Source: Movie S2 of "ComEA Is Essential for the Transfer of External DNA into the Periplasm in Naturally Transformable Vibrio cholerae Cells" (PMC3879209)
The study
The authors ask what ComEA, a competence protein whose relatives in other bacteria bind DNA in vitro, does when competent V. cholerae take up DNA. They use fluorescent fusions in live cells, mutants, DNA uptake and transformation assays, structural modelling and in vitro binding.

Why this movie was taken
It follows ComEA over time in live bacteria exposed to exogenous DNA. The cells express ComEA fused to mCherry (red channel only; brightness shows where the fusion protein is). The DNA is not labelled in this channel. Competence was induced with arabinose; washed cells were mixed with DNA and imaged immediately on a sealed agarose pad by wide-field epifluorescence. Single panel, 6 frames, one every 3 s; the printed clock runs from 00:00 to 00:15 (min:s). No scale is given for the movie. The caption does not say which DNA was used; the strain appears to be otherwise unmutated for uptake, as only another movie is labelled as a comEC mutant.

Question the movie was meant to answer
Does the distribution of ComEA-mCherry in the cell change over seconds in the presence of external DNA, and if so, where and how?

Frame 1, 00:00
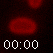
This competent *V. cholerae* cell carries ComEA-mCherry spread all around its envelope, with no focus yet. The fusion is slightly brighter along the whole outline and dimmer in the middle, the pattern expected when a protein fills the thin periplasm between the two membranes. A cytoplasmic protein would instead look brightest through the thick centre of the cell. Wide-field blur softens this rim, so the image alone cannot separate free periplasmic protein from membrane-bound protein. The neighbouring cell, only partly in view, also shows diffuse signal.

In work on Gram-negative competence, a type IV pilus captures DNA and helps bring it through the outer-membrane secretin PilQ. ComEA is thought to bind the double-stranded DNA in the periplasm, and ComEC then passes a single strand across the inner membrane. If ComEA is mobile and binds incoming DNA, it should collect wherever DNA enters, drawing down the diffuse pool. Ratchet-like binding of this kind could also stop DNA sliding back out.

DNA has already been added but is invisible here, so the even distribution suggests that this cell has not yet taken in enough to concentrate ComEA detectably. Whether it has bound any DNA at its surface cannot be told.

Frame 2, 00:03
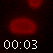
ComEA-mCherry stays spread around the envelope over these three seconds. The rim is still a little brighter than the cell centre, and no patch along it stands out beyond the pixel-to-pixel noise. The fully visible cell looks slightly dimmer all over, with no matching gain anywhere, so this is more likely bleaching or a small focus change than ComEA being drawn to one site. The neighbouring cell also remains diffuse.

An unchanged pattern does not mean the molecules are still: a freely diffusing periplasmic protein typically crosses a bacterium within seconds, so ComEA could be mixing continually while its average distribution stays even. The cell has therefore not yet brought in enough DNA at one point to hold ComEA there visibly. Probably no DNA has entered the periplasm yet, or the length inside is still too short to bind a detectable number of fusion molecules.

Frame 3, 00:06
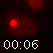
ComEA-mCherry has gathered from around the envelope into one intense focus beside a cell pole, at the cell edge, where periplasmic protein should lie. The rest of the cell has lost much of its signal, including the rim at the opposite pole. The neighbour stays diffuse and only slightly dimmer, so bleaching or defocus cannot explain most of that loss. New synthesis cannot explain the focus either, because mCherry takes many minutes to mature. Existing molecules have therefore moved.

The likely mechanism is diffusion and capture: mobile ComEA meets DNA entering at one site, probably through PilQ, and stays bound. Three seconds is enough for a mobile periplasmic protein to reach one site from the far pole, which supports the earlier idea of a mixing pool. Because so much collected in a compact spot, the DNA there is probably long and bunched up. The DNA is unseen, though, so ComEA self-clustering remains possible, and the saturated focus cannot be quantified.

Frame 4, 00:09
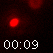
ComEA-mCherry has kept draining into the single focus, and this cell's mobile pool is now nearly exhausted. At the pole farthest from the focus, allowing for bleaching, about half the starting signal remained at 00:06 and no more than about 15% remains now. The faint glow that persists surrounds the focus evenly and reaches outside the cell, so it is mostly light spread from the focus rather than ComEA left along the envelope. The neighbour stays diffuse and about as bright, so bleaching or leakage alone is a poor explanation, especially as the focus grows while the pool empties.

The focus has kept its place at the cell edge but lengthened, roughly along the curve of the pole. That would fit more DNA entering and spreading within the thin periplasm, adding binding sites for ComEA. Saturation also makes a brightening spot look larger, though brightening alone should enlarge a round spot evenly.

Near-complete depletion implies that nearly all the ComEA was mobile and that capture greatly outpaces release. Individual molecules may still exchange, and the unlabelled DNA leaves self-clustering possible.

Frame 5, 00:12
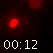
ComEA-mCherry has reached a plateau: nearly the whole pool is now held at one site, and the fast redistribution seen between 00:03 and 00:09 has essentially ended. The focus keeps its place at the cell edge and its elongated form, its slight narrowing is too small to interpret, and the rest of the envelope stays close to background.

Mobile ComEA would spread back around the periplasm within seconds if released, so the lack of refilling means that the site still retains it, either by slow release or by rapid recapture. If periplasmic DNA is the anchor, most of it probably remains there. The retention itself says nothing about transport into the cytoplasm: in the study's movie of a cell lacking ComEC, ComEA foci also form, and within minutes they disperse again, so ComEA can be freed without passing its DNA through that channel. With the free pool almost spent and the focus saturated, further DNA entry could go unseen.

The neighbour remains diffuse, so exposure to DNA alone does not trigger clustering in every cell at once. Occasional, independent uptake events would explain this, although chance nucleation of ComEA self-clusters could too.

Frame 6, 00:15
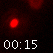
ComEA-mCherry remains held at the one site beside the pole, and this cell's envelope shows no recovery, so the plateau has now lasted about six seconds. The focus looks marginally smaller again, but the envelope gains nothing in return and the neighbour also dims slightly. Bleaching or a small focus change therefore explains this better than ComEA release or DNA leaving the periplasm.

The whole response was abrupt: no visible clustering through 00:03, rapid collection by 00:09, then retention for the few seconds that remain. Such holding would suit a ratchet that keeps incoming DNA from sliding back out, but no DNA movement is visible to show it. It need not reflect slow work by ComEC, because ComEA also clusters and later disperses in the study's movie of a cell lacking that channel. Nor is it likely to be permanent: in the study's 2-min-interval movie with DNA, the focus shifts along the cell, breaks up and is largely dispersed about eight to ten minutes after it is first seen.

The neighbour's visible part keeps its diffuse pool, so a similarly depleting focus just out of view is unlikely. In gonococci, the related protein ComE-mCherry collects on labelled imported DNA (PMC3999279), which favours DNA capture here too. Labelled DNA, or a ComEA mutant unable to bind DNA, would be needed to separate this from self-clustering in this cell.

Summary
ComEA-mCherry behaves as a mobile envelope pool that a single site can capture within seconds. At 00:00 and 00:03 the protein is spread around the cell, slightly brighter at the rim, as expected in the periplasm. By 00:06 much of it has gathered into one intense focus at the cell edge beside a pole, and the far pole, corrected for bleaching, keeps about half its signal. By 00:09 the far pole keeps at most about 15%, and the glow left near the focus is mostly light spread from it. The focus then holds its place through 00:12 and 00:15 with no refilling of the envelope. The neighbour's visible part stays diffuse and dims only gradually, by roughly a quarter over the movie, so bleaching or defocus cannot explain the emptying.

In the current model of Gram-negative uptake, a type IV pilus brings DNA through PilQ, periplasmic ComEA binds it, and ComEC passes a single strand into the cytoplasm. *V. cholerae* ComEA is described as unanchored, able to diffuse in the periplasm and acting as a Brownian ratchet (PMC8262900). Probably it diffuses until it meets entering DNA and stays bound, so that the DNA cannot slip back. The DNA itself is unseen.

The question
Yes, ComEA redistributes within seconds in the presence of external DNA. It moves from an even envelope distribution (00:00, 00:03) into one focus at the cell edge near a pole (00:06), almost empties the rest of the envelope by 00:09, and stays there at 00:12 and 00:15. The movie answers the "whether" and "where" clearly for this one cell. It answers "how" only partly: existing molecules must have moved, and diffusion with capture fits, but the 3 s interval and saturated focus hide the kinetics. It does not show that DNA causes the change, because there is no DNA signal and no DNA-free control here. In gonococci, the related ComE-mCherry is evenly spread without DNA and collects on labelled imported DNA (PMC3999279), which makes DNA capture the likelier reading. The study's movie of a cell lacking ComEC also shows foci, so clustering does not need that channel.

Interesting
1. One site consumes nearly the whole visible pool. The cell might then have little ComEA left for a second DNA molecule. In gonococci, ComE dosage sets how much DNA the periplasm can hold (PMC3999279). The depletion is clear, but the consequence here is a guess. The limit would be temporary: the cell lacking ComEC regains a diffuse pool about six minutes after its first foci are seen and clusters it again by 26 min. Test: give DNA of defined lengths, measure depletion without saturation, then add a second, differently labelled DNA.

2. The focus stays put although free ComEA is mobile. The complex may be held for a time, perhaps by DNA still threaded through PilQ, or it may be too large to diffuse far in seconds. I am fairly sure it is stationary over these 9 s, but not that it is fixed for longer: in the study's 2-min-interval movies, ComEA foci relocate, split and spread back into a diffuse pool within minutes, with or without ComEC. What releases them is not shown. Test: image PilQ and labelled DNA together at short intervals for minutes, and photobleach the focus to measure ComEA exchange.

3. The two cells differ: one switches abruptly between 00:03 and 00:06, while the neighbour's visible part stays diffuse. Uptake may start as a rare, random event in each cell, perhaps limited by pili. With two cells, confidence is low. Test: time focus onset in many cells with labelled pili, varying DNA dose and including no DNA.

